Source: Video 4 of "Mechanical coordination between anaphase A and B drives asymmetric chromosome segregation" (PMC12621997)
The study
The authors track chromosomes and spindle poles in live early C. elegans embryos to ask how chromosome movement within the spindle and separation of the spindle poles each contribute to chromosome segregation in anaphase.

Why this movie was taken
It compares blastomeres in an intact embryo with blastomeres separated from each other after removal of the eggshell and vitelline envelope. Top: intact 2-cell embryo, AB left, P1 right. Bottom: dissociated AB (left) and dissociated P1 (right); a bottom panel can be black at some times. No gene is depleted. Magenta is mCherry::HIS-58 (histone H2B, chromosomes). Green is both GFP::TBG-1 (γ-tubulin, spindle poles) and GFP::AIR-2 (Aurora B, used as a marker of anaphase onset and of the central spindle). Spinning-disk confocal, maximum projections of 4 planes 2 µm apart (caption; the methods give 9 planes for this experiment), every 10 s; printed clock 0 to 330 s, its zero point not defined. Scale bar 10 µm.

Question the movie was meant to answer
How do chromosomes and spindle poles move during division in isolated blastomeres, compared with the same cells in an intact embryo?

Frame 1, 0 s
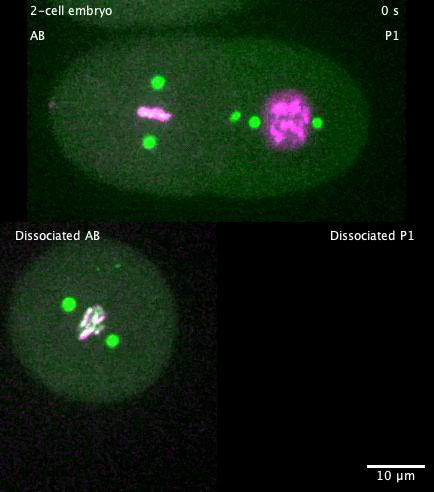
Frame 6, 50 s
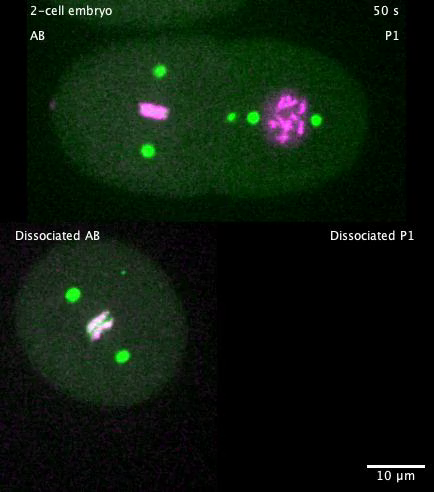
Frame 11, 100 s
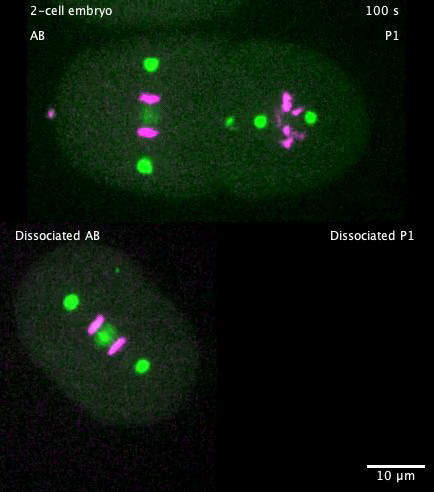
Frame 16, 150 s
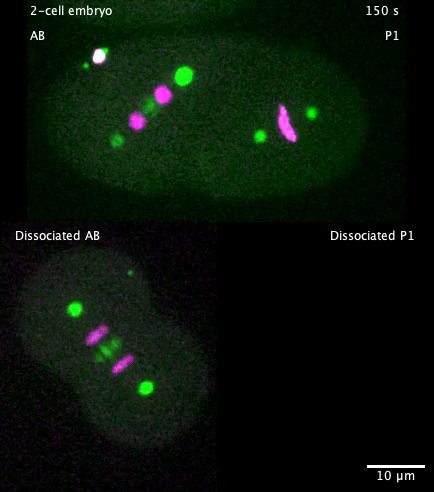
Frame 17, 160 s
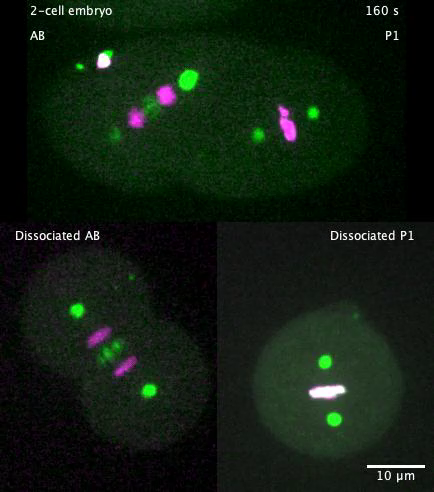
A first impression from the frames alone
A large share of spindle elongation comes before sisters part, so the brief poleward step could be recoil of a stretched half-spindle. Seen in frames: poles move steadily from about 10.5 to 14 µm in intact AB (0–50 s), from about 10 to 13.5 µm in isolated AB while it is still finishing congression, and from about 10 to 13.4 µm in isolated P1 (160–210 s). That is roughly 40% of the elongation reached by late anaphase, all with a single chromosome mass. Each half-spindle stretches to about 6–6.5 µm and then shortens by about 0.5 µm within 20–40 s of separation. Inference: pulled poles may load the pole-to-chromosome linkage while cohesion resists, and part of the apparent chromosome-to-pole movement would be elastic relaxation when cohesion is lost, not active kinetochore-microtubule shortening. The similar stretch and return in three cells fits this, although ordinary depolymerisation fits too.

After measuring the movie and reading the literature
Spindles lengthen before sisters part; recoil untested
In three cells from two-cell-stage worm embryos, the spindle lengthened by about 2.4 to 3 µm while the sister chromosomes were still together and each half-spindle then shortened by about half to one micrometre, but whether any of that is elastic recoil is untested and the paper's one-cell genetics point mainly to KLP-7-dependent shortening.

When sister chromosomes separate in the two-cell worm embryo, each set briefly approaches its pole. The first reader asked whether this is a stretched half-spindle springing back. The tests that would decide it (half-spindle length before onset with pulling reduced, blocked cohesin cleavage, photomarked microtubules) cannot be run on these movies. The only correlation available gave no support: r = 0.18 over six half-spindles.

The observation itself is sound in 3 of 3 measurable cells. With one chromosome mass present, pole distance rose from 10.4 to 13.0 µm in intact AB, 9.8 to 12.9 in isolated AB (a weak start because of tilt) and 10.0 to 12.4 in isolated P1. That is 32-39% of the gain reached 80-90 s later, and the share depends on where the clip begins. After separation the distance from pole to leading chromosome edge fell by 0.5-1.15 µm in 6 of 6 half-spindles. In Video 2, 2 of 2 zygotes measured also shortened.

Some details limit a recoil reading. Splitting one plate into two moves the measured centres poleward: in the first 10 s of intact AB the centre falls 0.8-0.95 µm and the edge 0.3-0.4 µm. The paper measures from the plate centre at onset, so its values probably include this step. Pole speed rises clearly in only 2 of 3 cells, starting before two sets are resolved. Shortening takes 40-60 s in isolated P1.

In the paper's zygotes, gpr-1/2 RNAi cuts pole separation to under half, yet early poleward movement is not smaller and later movement is larger. Removing KLP-7 as well blocks most movement. Both speak against recoil as the main cause, but neither was done in AB or P1, and the paper plots nothing before onset, so it is not shown that the earlier stretch was abolished.

Some published results go the other way. Klp-7 RNAi alone leaves some displacement and unchanged total segregation, with high variability. Midzone loss increases shortening, which suits an unloaded spring as well as tension-restrained depolymerisation. The flat 0.4-0.5 µm left in klp-7; gpr-1/2 zygotes matches the splitting step, so it bounds recoil without showing it.

Elongation before anaphase is known in zygotes, resistance by cohesed sisters is in print, and the poleward step is the source paper's finding (Figs 1, 5G). What is left is the rise and fall of half-spindle length in three cells, one of each type. Its cause is untested.

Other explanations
A. Recoil is the main cause, about 9%. FOR: stretch then return in 3 of 3 cells; fastest shortening soon after separation; more shortening after midzone cutting or spd-1 loss; residual movement in klp-7 RNAi alone. AGAINST: gpr-1/2 result and klp-7 with gpr-1/2 (zygotes only); no visible link of peak to shortening (uninformative); kinetochore microtubules mostly do not reach the pole and are thought to be transiently coupled, so strain could relax by turnover (inference).
B. Small recoil added to active shortening, about 13%, counted inside the 70%. FOR: klp-7; gpr-1/2 zygotes keep an early, then flat, displacement near 0.4-0.5 µm. AGAINST: it equals the 0.4-0.5 µm splitting step measured in intact AB, and pulling is low in that condition.
C. Geometry alone, about 3%. FOR: accounts for 0.4-0.5 µm. AGAINST: edge distance still falls 0.49-1.15 µm in 6 of 6 half-spindles.
D. Projection or tilt, about 3%. FOR: isolated AB frame 4; maximum projections of few planes. AGAINST: smooth rise in intact AB and isolated P1.
E. The earlier lengthening is microtubule growth, not stretch. It concerns the first event only and cannot be separated from strain by length; not assigned a figure.

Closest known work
Nearest: PMC11376571 (opened, passages read): zygote spindles lengthen mildly from about 100 s before onset, then faster. Same two-step elongation; differs in being zygotes, with no half-spindle return in the passages read.
PMC2991249 (opened, passages): cortical pulling before anaphase is countered by kinetochore attachment to cohesed sisters. Same load idea; says there is no anaphase A.
PMC13448692 (opened, passages): pole and chromosome separation from the 2-cell stage on, with clips cropped from 10 frames before onset. It may already contain these pole curves for intact AB and P1; I saw no half-spindle stretch or recoil in the passages read.
PMC5437269 (opened, passages): indirect, transient chromosome-to-pole coupling; states half-spindle lengths are maintained.
PMC5372008, PMC2938479: search hits only, not opened.
LEFT AS NEW: the rise and fall of half-spindle length around separation in one intact AB, one isolated AB and one isolated P1, and the size of the splitting step. The recoil idea itself is not new evidence.

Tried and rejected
Intact P1 as a fourth cell: depth tilt and lost sets. Isolated AB frame 1 (chromosomes uncongressed, misread as two plates) and frame 4 (tilt) are unreliable. Peak-versus-shortening correlation: n=6 half-spindles from 3 cells, r=0.18, no support and no power; its stretch values for isolated AB also rest on frame 1. Pole speed-up as a sign of released load: 2 of 3 cells, and it starts before sets are resolved. Exponential fit to tell recoil from depolymerisation: not attempted, 10 s sampling cannot tell. Edge-based remeasurement of Video 2: not done, so its values include the splitting step. Video 2 ablation panels viewed, shortening not measured; Videos 1 and 3 not measured (rotating). Intensities not used (saturated). Searches for recoil at anaphase onset gave no direct match in titles and abstracts, which does not prove absence.

